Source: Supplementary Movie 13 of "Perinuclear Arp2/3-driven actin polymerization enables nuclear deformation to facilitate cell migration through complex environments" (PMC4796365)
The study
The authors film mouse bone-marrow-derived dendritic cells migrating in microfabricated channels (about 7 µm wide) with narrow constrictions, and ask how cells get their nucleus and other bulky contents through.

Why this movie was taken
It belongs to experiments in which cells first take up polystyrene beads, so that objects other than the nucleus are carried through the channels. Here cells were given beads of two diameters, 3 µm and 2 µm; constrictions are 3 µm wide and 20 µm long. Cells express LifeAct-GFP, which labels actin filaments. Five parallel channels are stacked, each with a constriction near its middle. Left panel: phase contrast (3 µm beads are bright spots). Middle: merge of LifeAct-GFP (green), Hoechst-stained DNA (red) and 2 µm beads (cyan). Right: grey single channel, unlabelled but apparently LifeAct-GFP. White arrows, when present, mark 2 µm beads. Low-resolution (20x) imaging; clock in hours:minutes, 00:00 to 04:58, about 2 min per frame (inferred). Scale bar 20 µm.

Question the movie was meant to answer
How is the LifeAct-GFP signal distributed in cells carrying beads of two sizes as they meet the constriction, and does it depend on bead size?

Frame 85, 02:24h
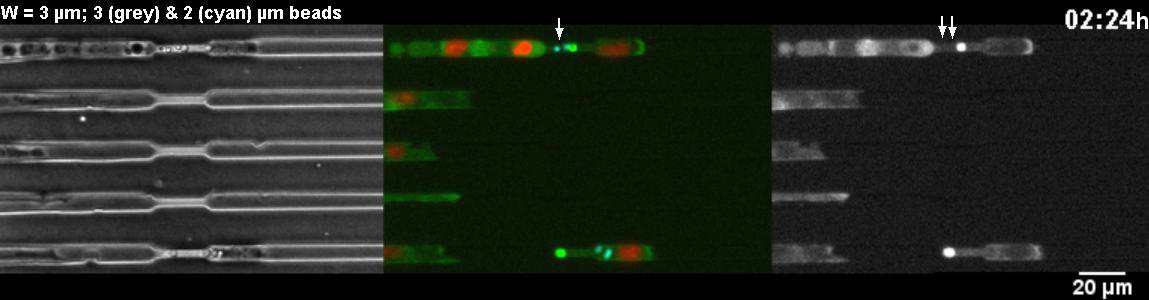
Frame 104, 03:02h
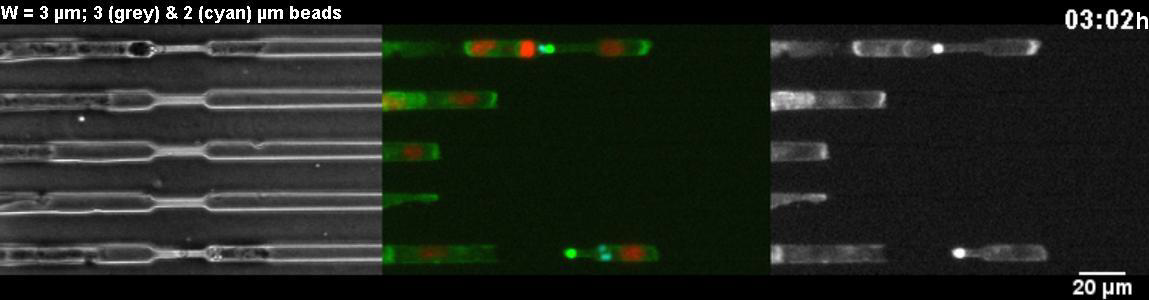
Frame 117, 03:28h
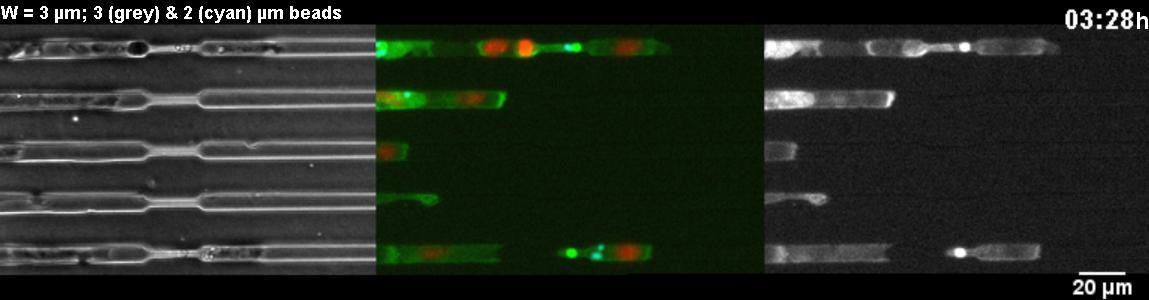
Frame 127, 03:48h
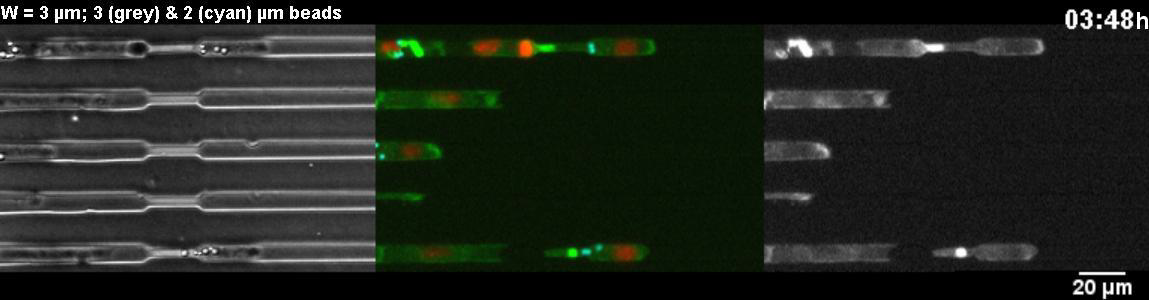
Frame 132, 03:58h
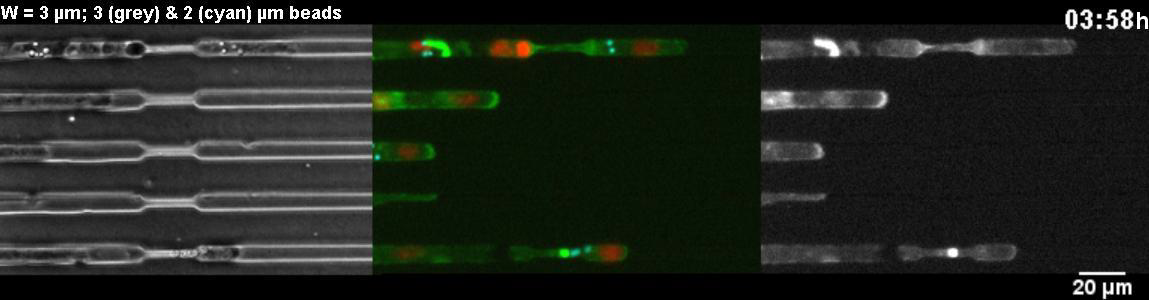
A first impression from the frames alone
An actin coat on one bead is lost in the wide mouth and rebuilt on re-entry within minutes. Seen: the bead slides back to the entrance by 02:50, its compact LifeAct focus spreads and nearly vanishes by 02:54, and a full focus is back by 02:58 once the bead is in the gap again. The bottom channel's focus stays bright meanwhile, so defocus is unlikely. The same bead thus serves as its own control. Inference: coat assembly follows local squeeze reversibly, acting more like a mechanical switch than a stable property of the phagosome. Known from other work: phagosomes can show transient actin flashes; a long-lasting coat that tracks squeeze would be a distinct behaviour.

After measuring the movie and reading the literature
A swallowed bead sheds and regrows its actin
In one migrating immune cell, a swallowed bead lost its bright actin coat at the wide mouth of a narrow passage and had a full coat again within minutes of going back in (2 of 2 such cycles), although other beads sat inside the passage with little or no coat.

Not tested: squeeze was not measured and no inhibitor was used on beads, so cause and mechanism stay inference. Intensities are clipped and frames are two minutes apart.

Dendritic cells that have swallowed 3 µm beads build a bright actin coat round a bead in a 3 µm gap. The first reader saw one coat vanish as its bead slid back to the mouth and return on re-entry. That is real. Three of three retreats I found lost the compact coat, and two of two re-entries regained it, both in one cell.

In the main event the coat is 248 grey levels on reaching the entrance at 02:50, then 185, 146 and 132. At 02:56 the bead is back in the gap, still uncoated; at 02:58, at the same position, it is 236. Saturated pixels go from 31 to 0 and back to 22. The bead stays visible in phase. The bottom focus, background, lead body and follower cell are steady, so focus and display scaling are unlikely. The summed signal of the whole window hardly changes, so I cannot separate net actin loss from spreading.

Frames 40-43 show a second cycle. In Movie 12 a coated bead retreats and drops from 234 to 119 to 76. That bead did not re-enter, and it brightened to 140 at the entrance later, where the contracting rear overlaps it.

Beads sliding backwards but still inside the gap keep their coat, which favours squeeze over direction of travel. But five in-gap cases go against a simple switch: an uncoated bead in Movie 12, a coat collapsing in place in the bottom channel from 244 to 88 as the cell changes shape, a swap of brightness between neighbours, a dim second bead that brightens when the first leaves, and a fluctuating pair in channel 4. The collapsed bead may have been shed. Bright foci without a visible bead also occur. So 'mechanical switch' is too strong: squeeze looks permissive, and cell state may matter too.

The nearest paper is the source itself. Fig. 6d shows a coat rising at entry and dropping at exit; 6h plots intensity against position; 6i pools negative speeds, and the text says beads held at a 2.5 µm entrance lack actin. A bead losing and regaining its coat is not described. Compression-triggered central actin in dendritic cells is also known (PMC12307229). What is left is a within-bead demonstration in one cell, and some exceptions worth a proper test.

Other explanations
1. Cell-state coupling (about 20%): rear contraction or traction, not squeeze, sets the coat. For: the cup at frame 41, the in-place bottom loss at 143-145 as the cell changes shape, the Movie 12 re-brightening at the entrance, swaps between neighbours. Against: lead body steady at 97-103, front band still present, and backward motion within the gap keeps the coat. Not excluded.
2. Intrinsic phagosome actin flashing coinciding with position (about 8%). For: in-gap fluctuations. Against: the bottom coat lasts from frame 77 to 143, over an hour and a half. Not tested: the follower cell in the top channel shows bright LifeAct clumps near beads in the wide part at about frames 123-145 (supplied sheets); I did not measure whether these are coats.
3. Defocus, rescaling, bleaching or splice (about 2%). Against: checks.
4. Optics/geometry: the same actin looks compact in the gap and spread in the mouth (about 3% as whole account). Against: 132 versus 236 at the same rim position 173.
5. A different bead re-enters (about 2%). Against: continuous phase track; a swap within 2 min cannot be formally excluded.

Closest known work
PMC4796365 (source; opened): nearest. Same: coat on entry, gone on exit, position-dependent. Left as new: one bead losing and regaining its coat (2 of 2, one cell), with the lag, and coatless moments inside the gap.
PMC12307229 (opened at passages): in dendritic cells local compression triggers a central actin pool; not round a phagosome, and its beads are in the outside gel.
PMC12889812 (abstract only): confining forces induce central actin via Cdc42/WASP in zebrafish neutrophils.
PMC2920849 (abstract only): actin and phagosome emptying, no confinement.
PMC7744523 (abstract only): phagosomal F-actin loss before lysosome fusion, no confinement.
Phagosome actin flashing is recalled; searches did not return its key papers, so novelty against it is untested.

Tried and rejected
First views were of the wrong channel, discarded. Defocus, rescaling and bleaching rejected. The whole-window sum (a check 'tot') does not show the loss as a clear drop (55,225 at frame 98, 49,043 at 100, 54,812 at 102) because the window also holds the follower cell, so it can neither confirm nor exclude net loss versus spreading. Merge-panel green stays high (greenprof 227, 214, 179 at frames 99-101) because cyan beads add signal; the grey panel was used. Bottom tracking at frames 61-76 jumps between beads, so the onset is a range. Movie 12 automatic bead detection at frame 83 is an outlier in x (250) but its value is listed. Channel 4 gave no clean retreat to the mouth. Movie 12 other segments were only sampled.

